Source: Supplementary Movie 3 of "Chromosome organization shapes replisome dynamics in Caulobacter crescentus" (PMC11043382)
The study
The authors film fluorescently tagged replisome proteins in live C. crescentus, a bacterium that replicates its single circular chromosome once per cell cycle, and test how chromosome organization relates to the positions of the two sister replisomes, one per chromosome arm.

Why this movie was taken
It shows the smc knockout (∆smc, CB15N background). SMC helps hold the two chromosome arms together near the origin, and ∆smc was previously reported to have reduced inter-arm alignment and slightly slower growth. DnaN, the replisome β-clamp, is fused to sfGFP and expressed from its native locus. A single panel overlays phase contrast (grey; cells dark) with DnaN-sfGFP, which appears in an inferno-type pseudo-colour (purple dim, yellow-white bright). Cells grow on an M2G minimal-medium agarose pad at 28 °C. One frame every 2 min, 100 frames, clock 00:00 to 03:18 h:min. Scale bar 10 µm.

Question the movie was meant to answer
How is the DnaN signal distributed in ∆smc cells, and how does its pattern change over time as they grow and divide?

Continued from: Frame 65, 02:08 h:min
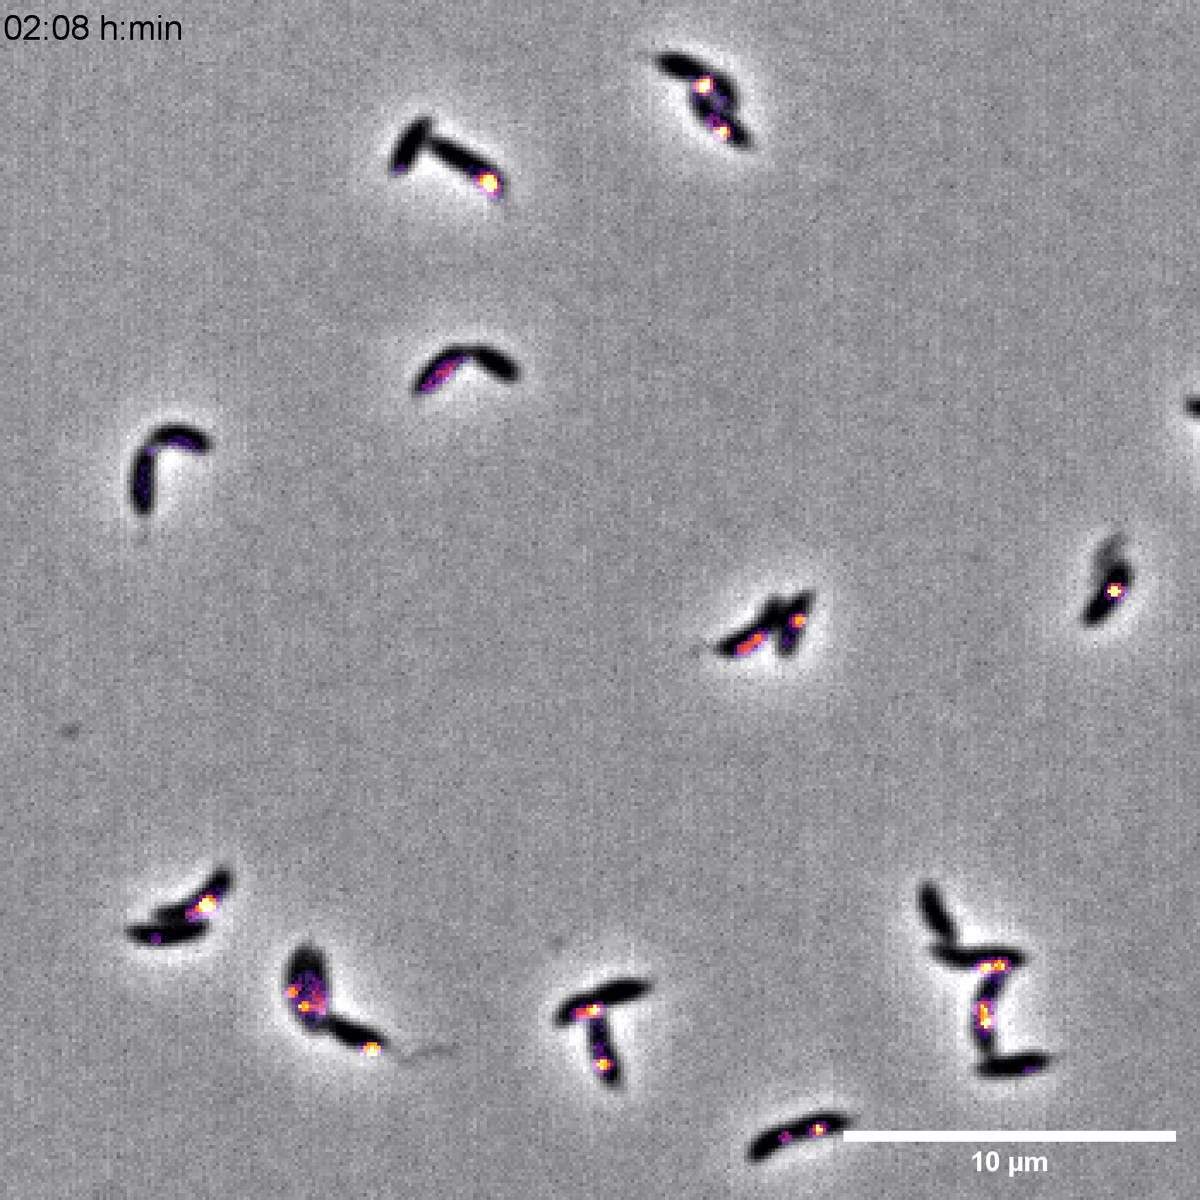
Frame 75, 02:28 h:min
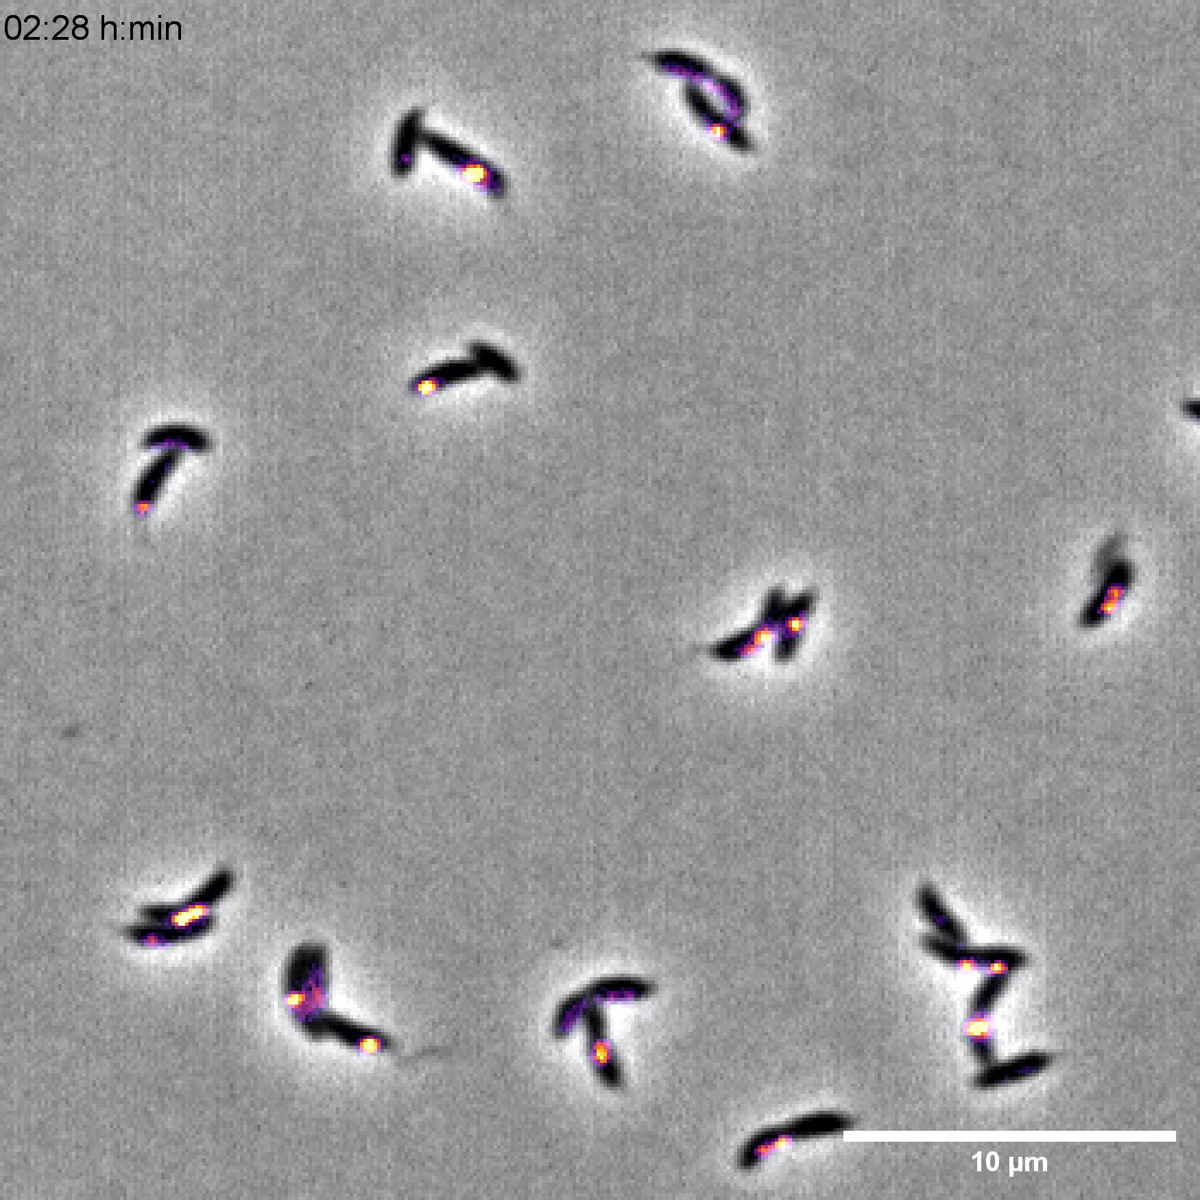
Replication restarts at outer poles, and clamp supply is clearly not the only control. The cell that had spread DnaN dimly through both halves gathers a focus at its stalk-bearing pole by 134 min. Its sister stays diffuse despite holding clamps, which fits a CtrA-dependent G1 block. In its neighbour, the clamp-rich half stays diffuse for over 20 minutes after termination, then forms a polar focus between 142 and 144 min. Recycled clamps therefore wait for a separate initiation cue, probably DnaA activity and origin licensing. Conversely, the dark half of the adjoining pair's upper cell gathers a faint spot by about 144 min with almost no visible clamp pool.

Two more rounds end: the uppermost pair's upper cell disperses its focus by about 134 min, and the bent cell's stalked half by about 140 min. Both fill their two halves, so these compartments were probably still open. Their S phases lasted roughly 80 and 90 minutes.

In the adjoining pair, one cell's doublet widens to nearly 1 µm while the other's collapses into one focus, so sister replisomes in ∆smc separate and rejoin independently in each cell. The V-shaped cell's richer daughter also stretches its signal.

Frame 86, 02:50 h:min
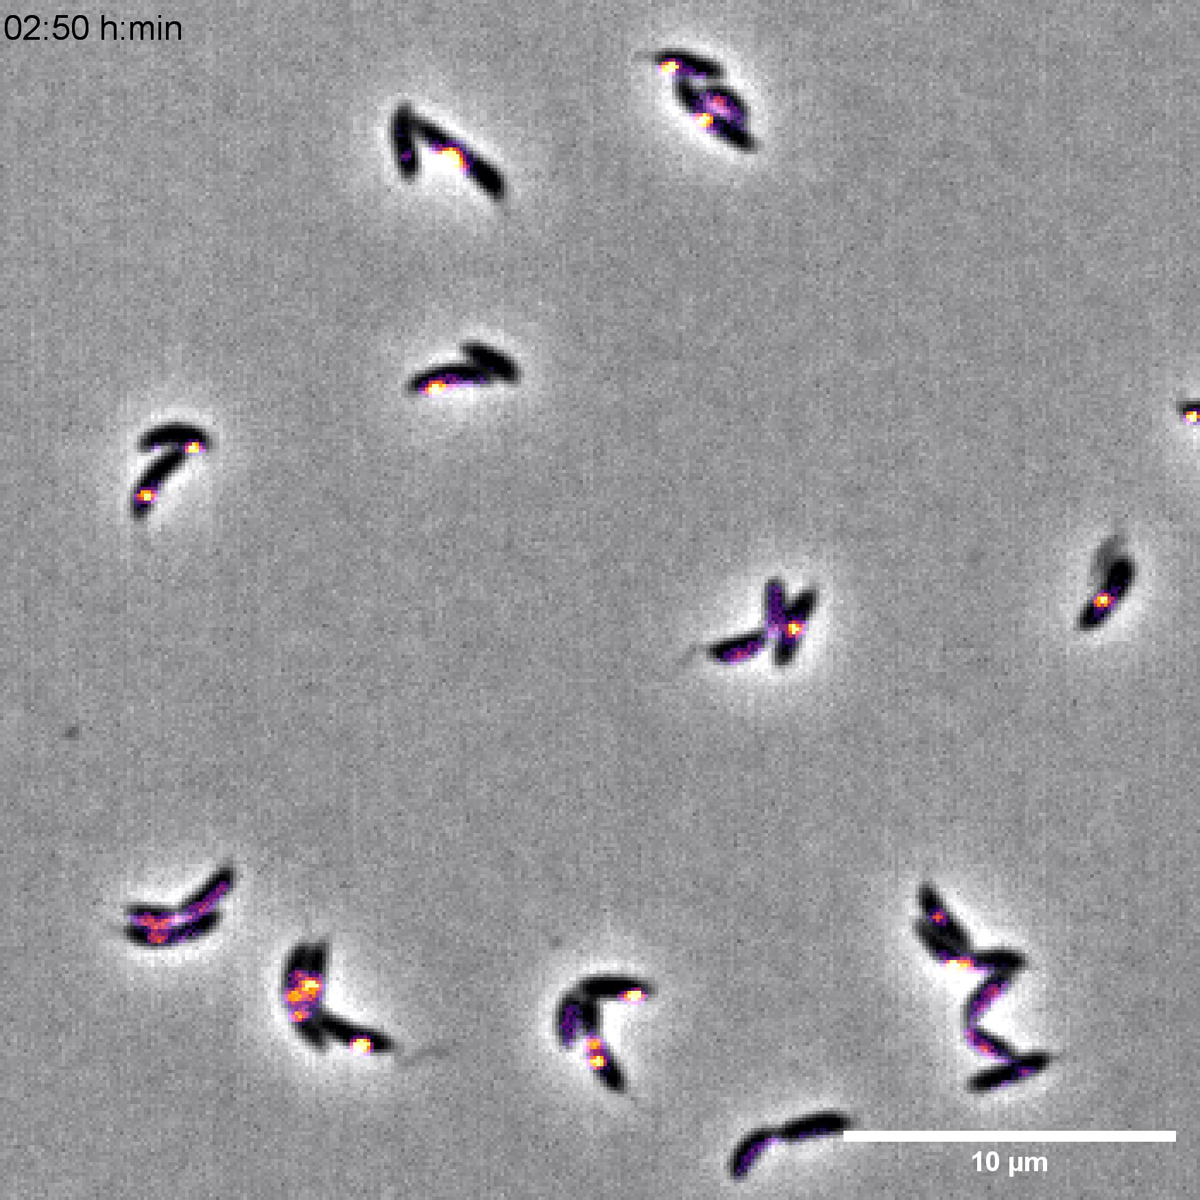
A pause of roughly 20–25 minutes separates termination from the next initiation in two lineages, followed by asymmetric restarts. In the uppermost pair's upper cell, DnaN gathers at one outer pole by 154 min; in the bent cell's lineage, the stalk-bearing half does so by 164 min. Their sisters stay diffuse, again consistent with daughter-specific control. The half previously held in apparent G1 elsewhere forms a focus by 162 min, roughly 28 minutes behind its stalk-bearing sister, and the long-stalked cell's newest sister does so at about 168 min, 44 minutes behind.

Several rounds finish. The adjoining pair's lower cell releases its clamps by 152 min, and both halves remain diffuse while hinging apart. The V-shaped cell's richer daughter releases its clamps into both halves by 160 min, about 96 minutes after starting. The central stalked cell's separated foci merge, then disperse into both halves by 164 min. The lowermost cell's doublet also converges and disperses at 158 min, but unevenly: one half keeps a much brighter pool.

Elsewhere, the foci of recent polar initiators move inward, about 0.8 µm in the longest cell. The adjoining pair's upper-cell doublet comes together without dispersing yet. Loss of SMC therefore does not prevent late replisome convergence.

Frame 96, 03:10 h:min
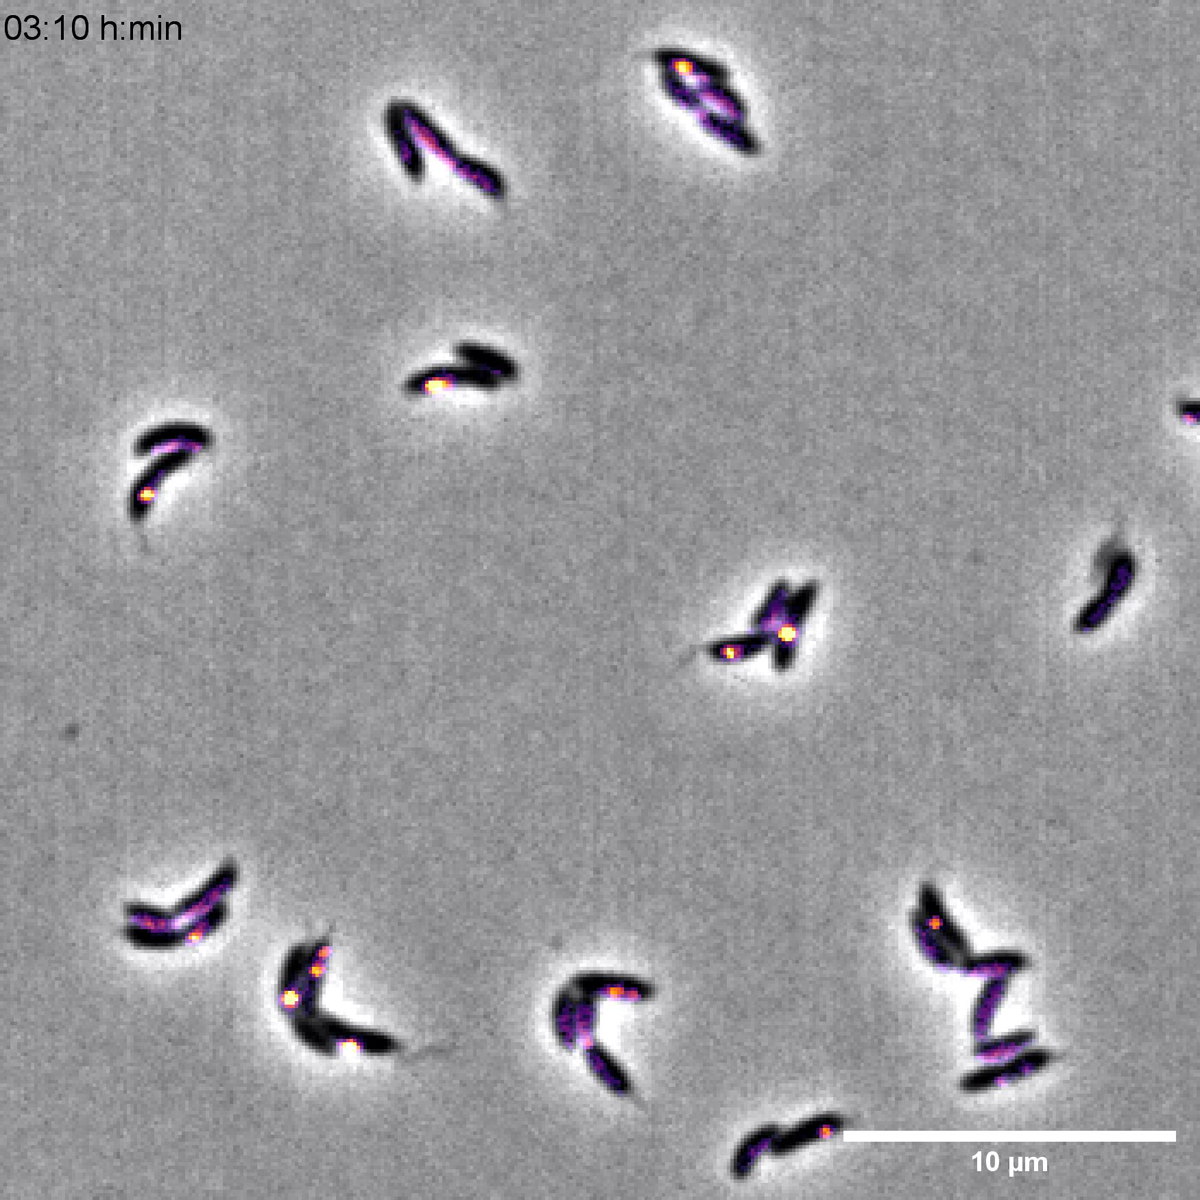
Another wave of termination passes through the population, and most cells bring their replisomes together before releasing the clamps. In the elongating cell's lineage, DnaN stays at midcell until 03:02, then spreads into both halves by 03:04 as the waist narrows. In the hooked cluster, the bent cell's lineage, the stalked cell's doublet merges by 02:52 and disperses by 02:56. The cell at the right, the uppermost pair's lower cell and the zigzag's (the former adjoining pair's) focus-bearing cell also become diffuse. Elsewhere in the zigzag, two diffuse sisters hinge apart.

In the long-stalked cluster, one cell's foci stay about 1 µm apart until about 03:00, then merge by 03:06 and remain bright, so meeting need not bring immediate release.

Initiation again follows one sister's schedule. The central stalk-bearing half gathers DnaN into a focus by 03:06, about 22 minutes after termination, while its sister stays diffuse. In the lowermost cell, the half with less DnaN forms a focus near its outer pole by 03:02, while its clamp-rich sister remains diffuse. Licensing, probably through CtrA and DnaA, therefore seems more decisive than clamp supply.

The hooked cluster's other active cell splits its focus by about 0.5 µm, consistent with sister replisomes separating mid-S phase.

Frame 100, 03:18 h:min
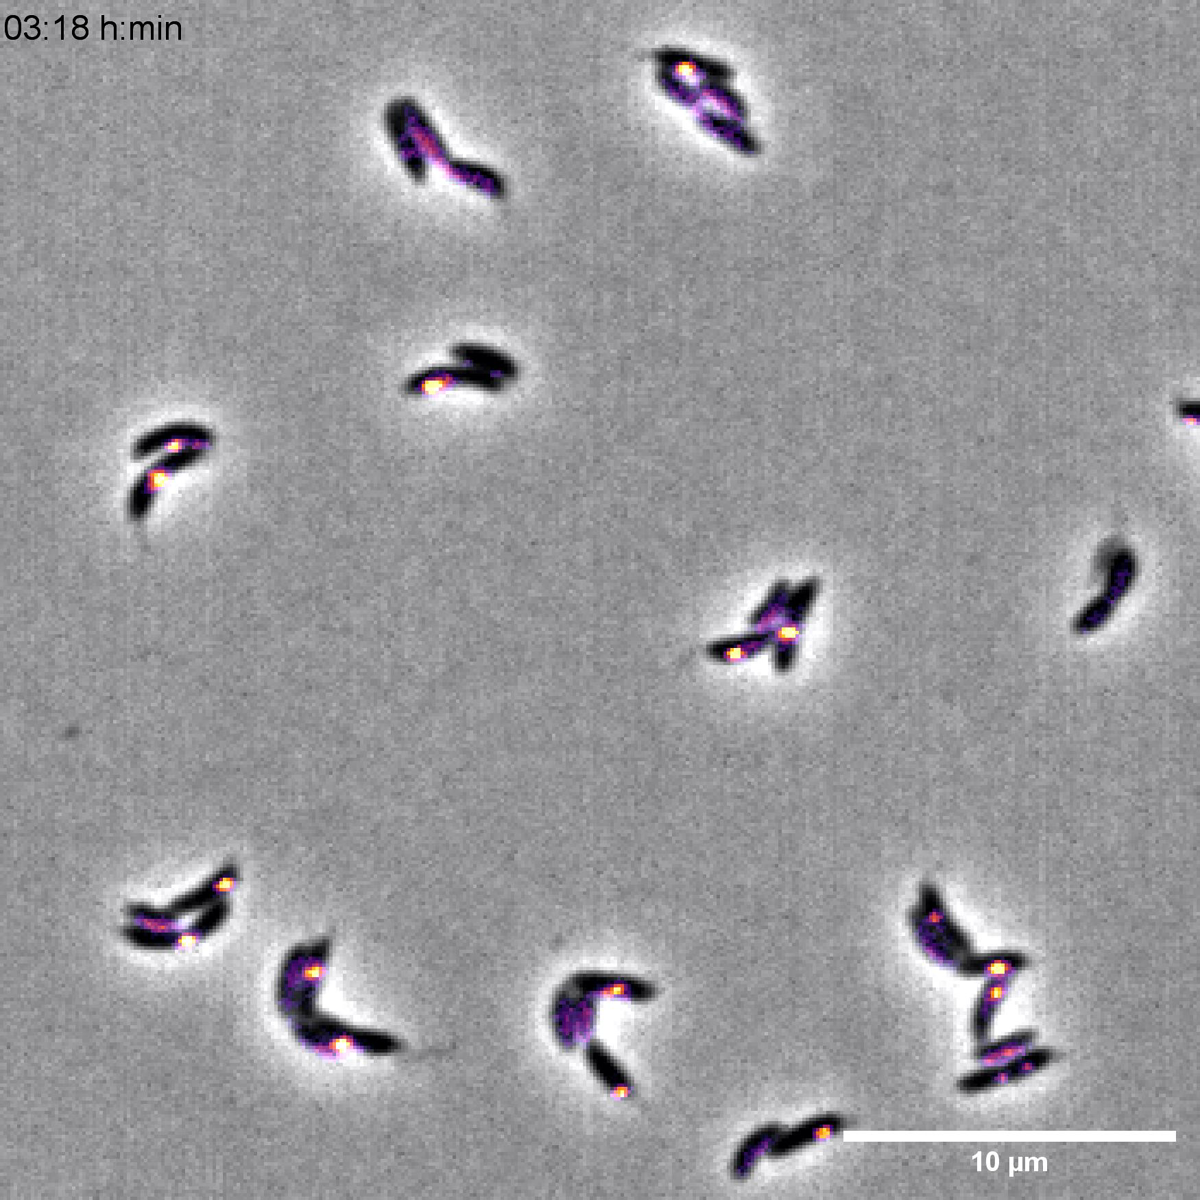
The population restarts replication after the last termination wave, and again one sister usually goes first. In the V-shaped lineage, the outer half condenses its diffuse DnaN into a focus at its outer pole at 03:12, about 32 minutes after clamp release, while its sister stays diffuse. The hooked cluster's stalked half forms a focus at its stalked pole by 03:18, about 22 minutes after termination, while its sister waits. Two neighbouring halves in the zigzag both gain foci at 03:12, one about 14 minutes after its clamps were released and the other about 40, so the delay is not fixed.

In the long-stalked cluster beside the V lineage, the focus of the cell whose replisomes had merged weakens at 03:12 and disperses by 03:14, probably at termination, some eight minutes after the merger. Its recently started neighbour shows two foci about 0.55 µm apart in one frame, at 03:10, and one again at 03:12, so its replisomes may part and rejoin early in S phase.

Across the movie, ∆smc cells keep the cycle of polar assembly, inward movement and late clamp release. Their replisomes repeatedly part and rejoin, but without wild type here, the frames cannot show whether SMC loss makes this more frequent.

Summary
*Caulobacter* copies its chromosome with two replisomes, and DnaN clamps concentrate at active forks. Diffuse DnaN-sfGFP therefore marks cells not visibly replicating. At 00:00 the population is asynchronous: some short cells hold dim, spread DnaN, while others carry one or two foci. Over 198 minutes, ∆smc cells repeatedly assemble DnaN near a pole, move it inward and disperse it late in the cycle, often as the waist narrows. Fifteen rounds that could be followed from first focus to release lasted about 70–135 minutes, typically near 90. Foci split by 0.5–1.2 µm and often rejoined, as in the uppermost cell (00:00–00:22) and the elongating cell (01:20–01:42).

After dispersal, one sister usually restarted first, often the stalk-bearing one where a stalk was visible. Where both sisters could be followed, the second gathered DnaN about 14 minutes to an hour later. This fits known CtrA/DnaA control, which was not imaged. Several lineages began second rounds, so growth, replication and division continue without SMC.

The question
In ∆smc, DnaN alternates between diffuse signal and one or two foci. Foci form near a pole, move inward, sometimes separate and rejoin, then disperse around division. The movie answers this descriptive question clearly: 00:00 shows single, paired and absent foci; 00:52 shows sisters in different states; 02:08 shows doublets; 02:50–03:18 shows dispersal and restarts.

It only partly answers how SMC affects replisomes. There is no wild-type comparison here; in the study's wild-type movie, foci also briefly stretch or double, so splitting alone is not specific to ∆smc. A single focus may hide two close replisomes, and crowded cells overlap late on. The frames cannot show whether separation is more frequent, wider or longer without SMC, nor is arm alignment visible.

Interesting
First, clamp release sometimes fills only one half of a dividing cell (00:18, 00:36, 01:40, 01:52, 02:00), leaving the other nearly dark. Termination probably follows cytoplasmic closure there. Confidence is moderate; photobleaching one half, with a membrane or FtsZ marker, would test whether the halves still exchange DnaN.

Second, clamp supply does not predict who starts. All five nearly dark halves later gather a faint, flickering spot, about 14–56 minutes after their clamp-rich sisters. The lowermost cell's clamp-poorer half forms a focus by 03:02 while its richer sister stays diffuse through 03:18, and restarts elsewhere take from about 4 to over 30 minutes. Licensing probably matters more. The pattern is clear but the cause is uncertain, and the faint spots are near the detection limit; CtrA and origin reporters, with tuned DnaN levels, would test it.

Third, merging does not always end replication. The elongating cell's foci part by about 0.65 µm at 00:50 and are one again at 00:52, yet it keeps a focus for almost another hour; late mergers, by contrast, precede release by only about 2–8 minutes. Midcell foci also part and fuse in *E. coli* and *B. subtilis* (PMC5293282). The forks may meet in space while still apart on the chromosome. Confidence is moderate, because a merger could be a projection or focus effect; 3D imaging with a second replisome protein and labelled terminus and arm loci, alongside wild type, would distinguish these.

